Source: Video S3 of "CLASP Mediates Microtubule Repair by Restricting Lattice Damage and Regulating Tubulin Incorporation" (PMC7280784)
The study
The authors use purified proteins, with no cells, to test what CLASP2α does to damaged or incomplete microtubules. Microtubules grow from stabilised seeds fixed to glass and are filmed by TIRF microscopy. TOG2-S is a CLASP2α fragment: the TOG2 domain plus an adjacent positively charged region that lets it bind microtubules.

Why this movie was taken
An engineered kinesin-5 dimer (Kin-5), already known to generate tubulin ribbons and protofilament sheets at plus ends, is used to supply partial protofilament assemblies. Magenta, Rhodamine-tubulin; green, Kin-5-GFP (30 nM); blue, TagBFP-tagged CLASP2α or TOG2-S. Four panels: upper left, Kin-5 alone (no blue protein); upper right, with 30 nM CLASP2α; lower left, with 30 nM TOG2-S; lower right, with 100 nM TOG2-S. Yellow arrowheads mark positions the authors chose to follow. One frame per 4 s; the printed clock (min:s) runs from 00:00 to 10:00. The lower-right panel is black in the last frame. Scale bar 2 µm.

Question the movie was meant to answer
How do microtubule plus ends grown with Kin-5 change shape and behave over time, and does this differ with CLASP2α or TOG2-S?

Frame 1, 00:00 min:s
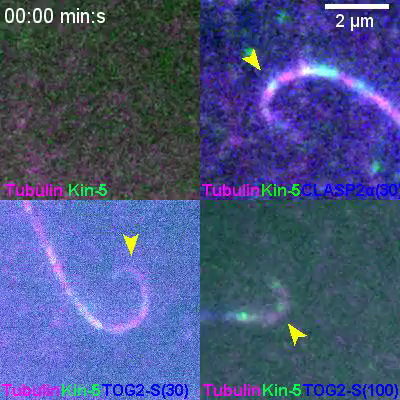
Each filament is a microtubule growing from a stabilised seed. GTP-tubulin adds to the plus ends of its protofilaments, usually 13 or 14, which bond sideways and close into a stiff, straight tube. Kin-5 walks toward plus ends, pauses there and, in a proposed model, braces each incoming tubulin against its protofilament end, so that long curved bundles of protofilaments survive before they close (PMC4600729). TOG2 alone can suppress catastrophes and promote rescues when held on microtubules, though TOG2-S was not found on the strongly curved outermost ends (PMC6035287). The experiment asks whether CLASP2α, or just TOG2-S, changes the fate of such partial lattices.

With CLASP2α and with both TOG2-S doses, the plus ends are already curled into hooks. With CLASP2α and 30 nM TOG2-S, the tubulin signal fades toward the tip, as expected if the hook holds fewer protofilaments than the shaft, although a tip lifting out of the TIRF field would also dim. A complete tube would resist bending to a radius below 1 µm, which favours partial sheets. At 100 nM, TOG2-S marks a tubulin-poor stretch of shaft that ends about 1.3 µm before the bend, probably the seed, because TOG2-S prefers GMPCPP lattice (PMC6035287); little is on the hook, which carries Kin-5 puncta. In the Kin-5-alone field no microtubule has yet appeared, so the comparison must wait.

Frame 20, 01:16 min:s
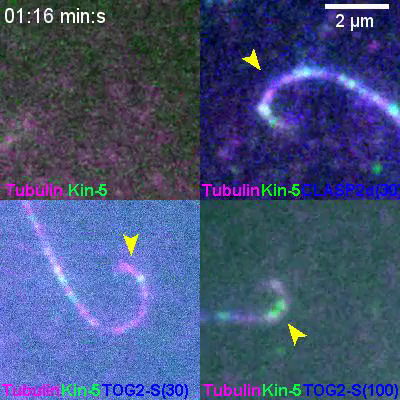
The curled ends lengthen slowly while the motors on them turn over. With CLASP2α and 100 nM TOG2-S, each hook gains roughly 0.4-0.5 µm in this interval along its curve, so tubulin is probably adding to a partial lattice that neither shortens nor straightens. At 30 nM TOG2-S, the hook keeps its shape, and its tip brightens within the first 20 s or so and then stays bright. That is abrupt for gradual filling-in, so the tip probably settled closer to the glass.

Kin-5 patches come and go, and with CLASP2α some reach the hook's tip, so the curved lattice still offers a usable track. At 100 nM TOG2-S, a cluster appears to pass from the shaft into the bend late in the interval, roughly 0.7 µm in 12 s if it is the same cluster, a plausible plus-end-directed kinesin-5 speed.

In the Kin-5-alone field, a faint streak of tubulin and Kin-5 at the edge may be the first plus end coming into view. Without that control, the hooks' persistence cannot yet be credited to CLASP2α or TOG2-S.

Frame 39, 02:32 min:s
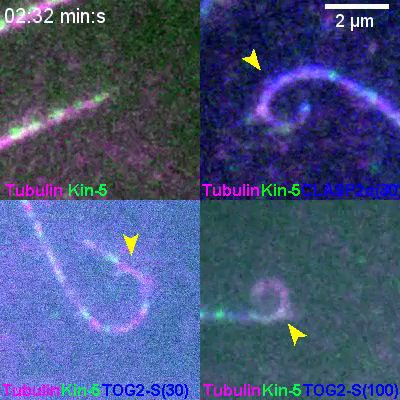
The curled plus ends keep lengthening, and at 30 nM TOG2-S one now splits into curved and straight parts. From about 01:20 its tip forks: the original curled prong stays, while a second bundle leaves it along a nearly straight line and reaches over 1 µm further by 02:32, roughly 1 µm/min. Some protofilaments have therefore probably begun to grow straight while others keep the curl; the distal stretch is faint, so it may hold few protofilaments or lie partly outside the TIRF field.

With CLASP2α, the hook spirals inward by roughly half a micrometre with CLASP2α concentrated at its advancing tip. A faint spur at the bend may be a second protofilament bundle. At 100 nM TOG2-S, the hook winds into a nearly closed ring about 0.9 µm across. The large Kin-5 cluster leaves the bend early, so it is not needed there to hold the curl.

With Kin-5 alone, two microtubules appear within one 4 s step at 01:44, too fast for growth, so they probably came into the TIRF field. The followed plus end then extends straight by over 1 µm, carrying Kin-5, and barely advances after 02:24. Its tapering tip could still be a partial sheet, but it has not curled.

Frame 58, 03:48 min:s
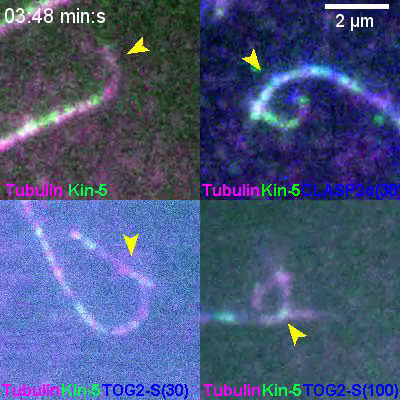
The bent lattices are now giving rise to straight growth at both TOG2-S doses. At 100 nM, a second end leaves the bend in line with the shaft and extends by roughly 1 µm, a plausible growth distance for the interval. Fainter tubulin beyond its bright part suggests that the filament continues above the TIRF layer, so its true length is uncertain. The ring keeps its own share of protofilaments. From about 03:08 it becomes angular, and by 03:24 a Kin-5-bearing projection leaves its far side.

At 30 nM, the straight prong gains about 0.5 µm and then stops near 03:00, although it stays bright and straight. It also begins to stick out slightly behind the corner where it meets the curl, as if the bundle had stiffened and pulled out of line with the bent lattice. The old curled prong is faint.

With CLASP2α, the spiral's tip creeps inward by about 0.3 µm with CLASP2α still on it, and Kin-5 keeps loading onto the hook.

With Kin-5 alone, a curved extension of nearly 2 µm appears between 03:16 and 03:24, too fast for growth, so a sheet probably settled into the TIRF field. The earlier straight tip was therefore perhaps not the true end, and curling needs neither CLASP2α nor TOG2-S.

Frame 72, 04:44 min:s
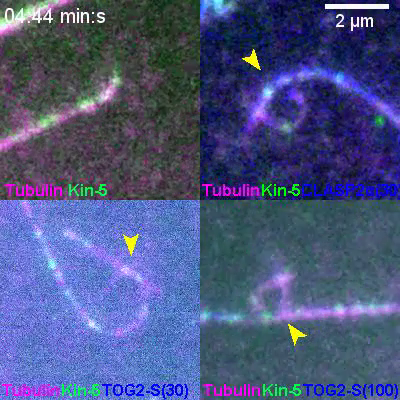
Without CLASP2α or TOG2-S, the curled Kin-5 sheet now fails. Its end retreats by roughly 1 µm, mostly between 03:52 and 04:00, and the loss runs from the tip toward the base, as expected if poorly bonded protofilaments lose tubulin. Lifting from the glass could contribute, but would not so readily proceed in order from the tip. The loss stops at a short, bent, Kin-5-bearing stub, so the shaft survives.

The other three curled lattices persist. At 30 nM TOG2-S, the old curled prong brightens from about 03:56 and lengthens to roughly 1 µm as a faint inward branch, starting where the tip forked. It is therefore probably the other half of that split end rather than a separate filament lying across the hook. The straight prong does not lengthen, but projects further behind its corner.

With CLASP2α, the spur at the bend reaches about 0.5 µm and carries Kin-5 by 04:36, while the spiral keeps CLASP2α at its slowly advancing tip. At 100 nM TOG2-S, Kin-5 moves up the ring into its curved outer projection, which then fades; the ring remains. The straight end jumps by over 1.7 µm to the field edge in one 4 s step at 04:20, too fast for growth, so a longer filament probably settled into the TIRF field.

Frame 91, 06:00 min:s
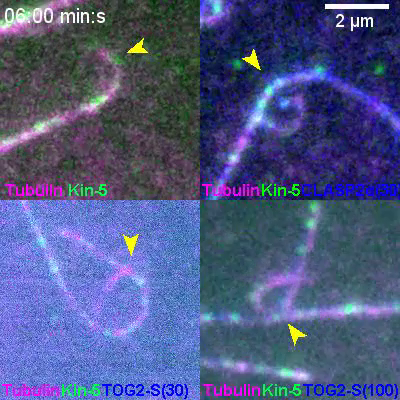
The partial lattice with CLASP2α now supports a long straight outgrowth. The spur at the bend lengthens by about 2 µm in two or three 4 s steps, between 05:04 and 05:12, and leaves the field, carrying Kin-5 and CLASP2α. That is far faster than usual growth, so most of it probably settled into the TIRF field. The spiral survives: its CLASP2α-marked tip advances a further 0.2-0.3 µm, and Kin-5 clusters cross it and leave.

At 100 nM TOG2-S, the ring's faded outer projection, which had curved over the ring, reappears upright at 04:56. Its end then advances at roughly 1.1 µm/min with Kin-5 near its tip and TOG2-S along its tubulin-poor length. A neighbouring uncurled microtubule that enters view at 05:48 grows at about the same rate, so this is probably ordinary tubulin addition on a bundle that has straightened; the ring persists. At 30 nM, the inward branch lengthens, and the overshoot behind the corner disappears abruptly at about 05:28, leaving a clearer fork. The straight prong itself gains nothing.

With Kin-5 alone, the stub regrows by a little over 1 µm but curls into a hook again, and its tip then slips back slightly by 06:00. The shaft can therefore rebuild a sheet, but no straight branch has emerged from it.

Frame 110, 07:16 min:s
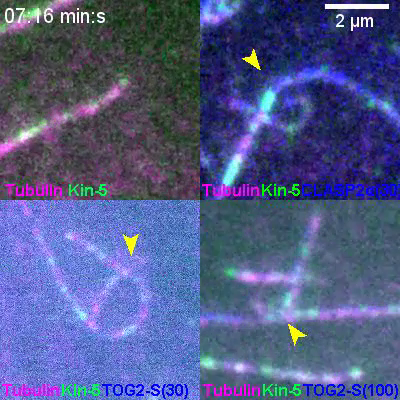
The two fates of a curled lattice now separate. With Kin-5 alone, the rebuilt hook is lost from tip to base between 06:24 and 06:36, shortening by well over 1 µm in successive frames. That is at least several µm/min, as expected for rapid tubulin loss, although lifting from the glass could add to it. As before, the shaft survives, and its stub regrows slowly and nearly straight.

At 100 nM TOG2-S, the ring opens within one 4 s step, at 06:28. Its outer arc becomes a straight rod of similar length with Kin-5 near the free end, leaving a short stump at the base. The curved bundle probably detached or broke there and sprang straight. A closed loop that broke and joined the growing microtubule has been reported with Kin-5 alone (PMC4600729), so opening in itself needs no TOG2-S; here the freed arc is not lost. The rod's other end runs faintly past the upright branch, and the branch's tip retreats by roughly 0.5 µm, then holds.

At 30 nM, the inward branch straightens and reaches the shaft by about 06:12, then persists. With CLASP2α, Kin-5 clusters still visit the surviving spiral, whose tip keeps its CLASP2α, while the long outgrowth remains. A faint spur grows from the shaft's opposite side after about 06:40, in line with the spiral's base, and may be another branch.

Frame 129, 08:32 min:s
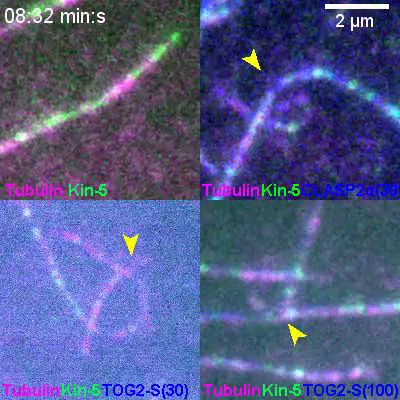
With the curled sheet gone, the Kin-5-alone shaft elongates without curling. Its plus end advances about 2 µm between 07:16 and 08:32, roughly 1.7 µm/min, along a gently curved path. Its last half-micrometre or so is rich in Kin-5 but poor in tubulin, so it may still be a thin, incomplete sheet. Kin-5 at a growing tip therefore does not inevitably produce a hook. Straight growth needs neither CLASP2α nor TOG2-S; what differs so far is whether curled lattice survives beside it.

With CLASP2α, the spiral remains, visited by Kin-5 clusters, with CLASP2α still on its inner tip. The opposite spur persists and lengthens by roughly half a micrometre, supporting a real branch.

At 100 nM TOG2-S, the straightened arc remains able to grow: after 07:40 its Kin-5-bearing end adds nearly 1 µm and reaches the field edge by 08:08. The new part is thinner in tubulin than the rod, so it may hold fewer protofilaments. The base stump persists.

At 30 nM, the inward branch brightens and by 08:08 crosses beyond the shaft by about 0.7 µm, as a growing plus end could, while the first straight prong still has not lengthened. The original arc dims but remains, perhaps from loss of Kin-5 or tubulin, or partial lifting from the glass.

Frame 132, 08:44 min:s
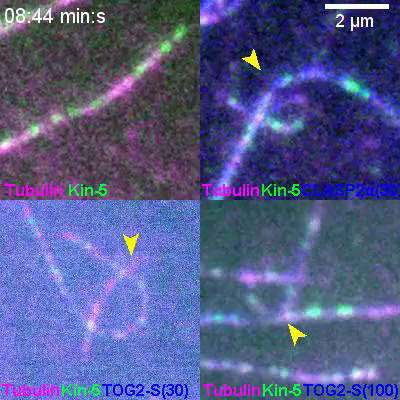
The curved lattices that survive with CLASP2α and TOG2-S remain usable Kin-5 track. With CLASP2α, Kin-5 loads onto the opposite spur by 08:36, with one cluster near its base and another near its far end, and a cluster is again near that end at 08:44. This supports a real protofilament branch. Kin-5 also shifts position along the spiral, which keeps its shape and the CLASP2α on its inner tip.

At 30 nM TOG2-S, the original arc is again continuous with the shaft by 08:40 and carries Kin-5. The gap of about 0.5 µm closes too fast for ordinary growth, so the earlier dimming was probably motor turnover or lifting from the glass rather than tubulin loss. At 100 nM, the base stump persists with Kin-5 on it.

With Kin-5 alone, the uncurled plus end adds about 0.25 µm, close to its earlier rate, with Kin-5 still at its tip.

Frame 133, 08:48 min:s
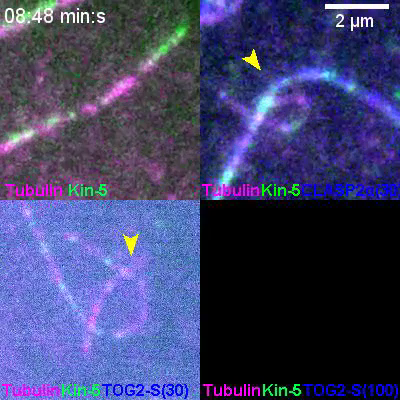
The spiral's inner end now appears to join the shaft. At 08:44 a CLASP2α spot still sat on the free tip inside the loop; at 08:48 that spot has gone, and a tubulin arm begins to span from the top of the loop to the shaft. In one 4 s step this is probably the inner arm swinging or straightening onto the shaft rather than growing there, and CLASP2α enrichment is lost together with the free end. Kin-5 on the curl thins to a patch on its lower arc while tubulin still traces it, and new Kin-5 clusters appear on the shaft just below the bend. The opposite spur remains as a straight tubulin line with Kin-5 near its end.

At 30 nM TOG2-S, the arc loses much of its Kin-5 but keeps a faint tubulin trace, which fits motor turnover as the cause of its earlier dimming. With Kin-5 alone, the plus end holds its position and its Kin-5; 4 s is too short to call this a pause.

The 100 nM field is blank because its recording has ended, so it says nothing about whether the stump or branches survive.

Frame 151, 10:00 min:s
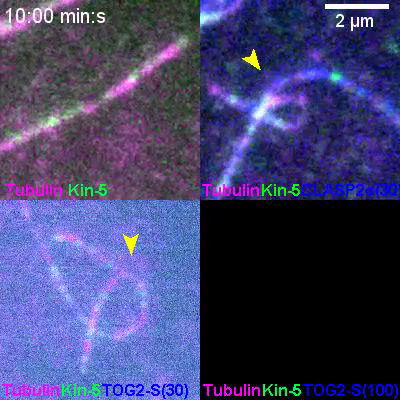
The Kin-5-alone end loses its thin tip and rebuilds it, while lattice derived from curls persists with CLASP2α and 30 nM TOG2-S. With Kin-5 alone, the Kin-5-rich, tubulin-poor tip falls back by nearly 1 µm within one 4 s step, by 08:52. That is about 14 µm/min, comparable with freshly severed plus ends in tubulin alone in another movie of this study, so rapid tubulin loss is plausible. The loss then stops. The end waits until about 09:12 and regrows by 09:48 along a straighter path with roughly twice the tubulin signal, so the new stretch may hold more protofilaments.

With CLASP2α, the spiral has become a closed loop whose straight upper arm reaches the shaft, and tubulin and Kin-5 brighten where they meet, so the inner end has probably stayed on the shaft. The opposite spur gains about 0.4 µm and nears the field edge, carrying Kin-5 and CLASP2α. It lies in line with the loop's lower arc and was there while the spiral's inner tip was still free, so it is not that tip growing past the shaft.

At 30 nM TOG2-S, the crossing branch adds roughly half a micrometre, and the arc's Kin-5 returns, supporting turnover. The first straight prong persists without lengthening, so these lattices are stable but not all growing. These single examples suggest that CLASP2α or TOG2-S lets partial lattices persist long enough to regrow.

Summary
A microtubule plus end grows as protofilaments add GTP-tubulin, bond sideways and close into a stiff tube. With Kin-5, some protofilaments instead persist as thin, curved lattices, probably open sheets or bundles, which can be lost, lengthen or give rise to straight growth. With Kin-5 alone, a hook seen at 03:48 retreated by 04:00, re-formed by 06:00 and was lost from tip to base between 06:24 and 06:36. Each time the shaft survived; it then grew nearly straight, lost a thin tip in one step at 08:52 and rebuilt it with more tubulin by 09:48. With CLASP2α, the hook wound slowly into a spiral with CLASP2α on its advancing tip until 08:44, after which its inner end joined the shaft; a long straight outgrowth left the bend around 05:08. At 30 nM TOG2-S, the curled tip forked from about 01:20: one prong grew straight and stopped near 03:00, and the other became an inward branch that crossed the shaft. At 100 nM, a ring formed by 02:32 and bore straight outgrowths, and its arc sprang straight at 06:28. Kin-5 came and went on all of these lattices.

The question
Partly. Plus ends grown with Kin-5 curl in all four conditions, so curling needs neither CLASP2α nor TOG2-S. With Kin-5 alone, the hook is lost twice before the end grows straight (03:48, 06:00, 08:44). With CLASP2α or TOG2-S, curved lattice is not lost in this way: it endures, splits or straightens, and carries straight outgrowths (06:00, 08:44, and 10:00 except at 100 nM). This suggests that both stabilise partial lattices and let them regrow, possibly into complete tubes, and that TOG2-S is enough. It agrees with earlier work in which CLASP2α helped incomplete, often curled, ends to recover into tubes (PMC6035287). However, Kin-5 alone can also let curled branches straighten and rejoin the microtubule (PMC4600729), so straightening itself may not depend on CLASP. Each condition shows one chosen example, TIRF cannot count protofilaments or exclude some ends settling onto the glass, and the 100 nM recording ends early. No dose effect can be judged.

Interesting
1. CLASP2α rides on the spiral's inner tip for over six minutes as it creeps forward by roughly 0.2 µm/min (02:32 to 08:44), and the enrichment vanishes when that end meets the shaft (08:48). It may mark, and perhaps hold, exposed ends of a partial lattice that grow much more slowly than a tube. Confidence is good for the enrichment and low for its role. Single-molecule dwell times on tip and shaft, and TOG2 mutants unable to bind tubulin, would test this.

2. At 100 nM TOG2-S, the ring's arc becomes a straight rod of similar length in one 4 s step and later grows (06:28 to 08:08). A loop that broke and joined the microtubule is known with Kin-5 alone (PMC4600729), so TOG2-S may act by preserving the freed arc rather than by opening the ring. I am fairly sure of the straightening, but the cause is a guess. Cryo-electron tomography or calibrated tubulin intensity before and after could count protofilaments.

3. Curls keep their shape as Kin-5 patches leave (from 02:32 in the ring; 08:48 in the loop), so dense motor may help to form a curl but not be needed to keep it. Confidence is moderate, because dim motors could remain. Washing out Kin-5 while retaining tubulin, with or without TOG2-S, would test this.

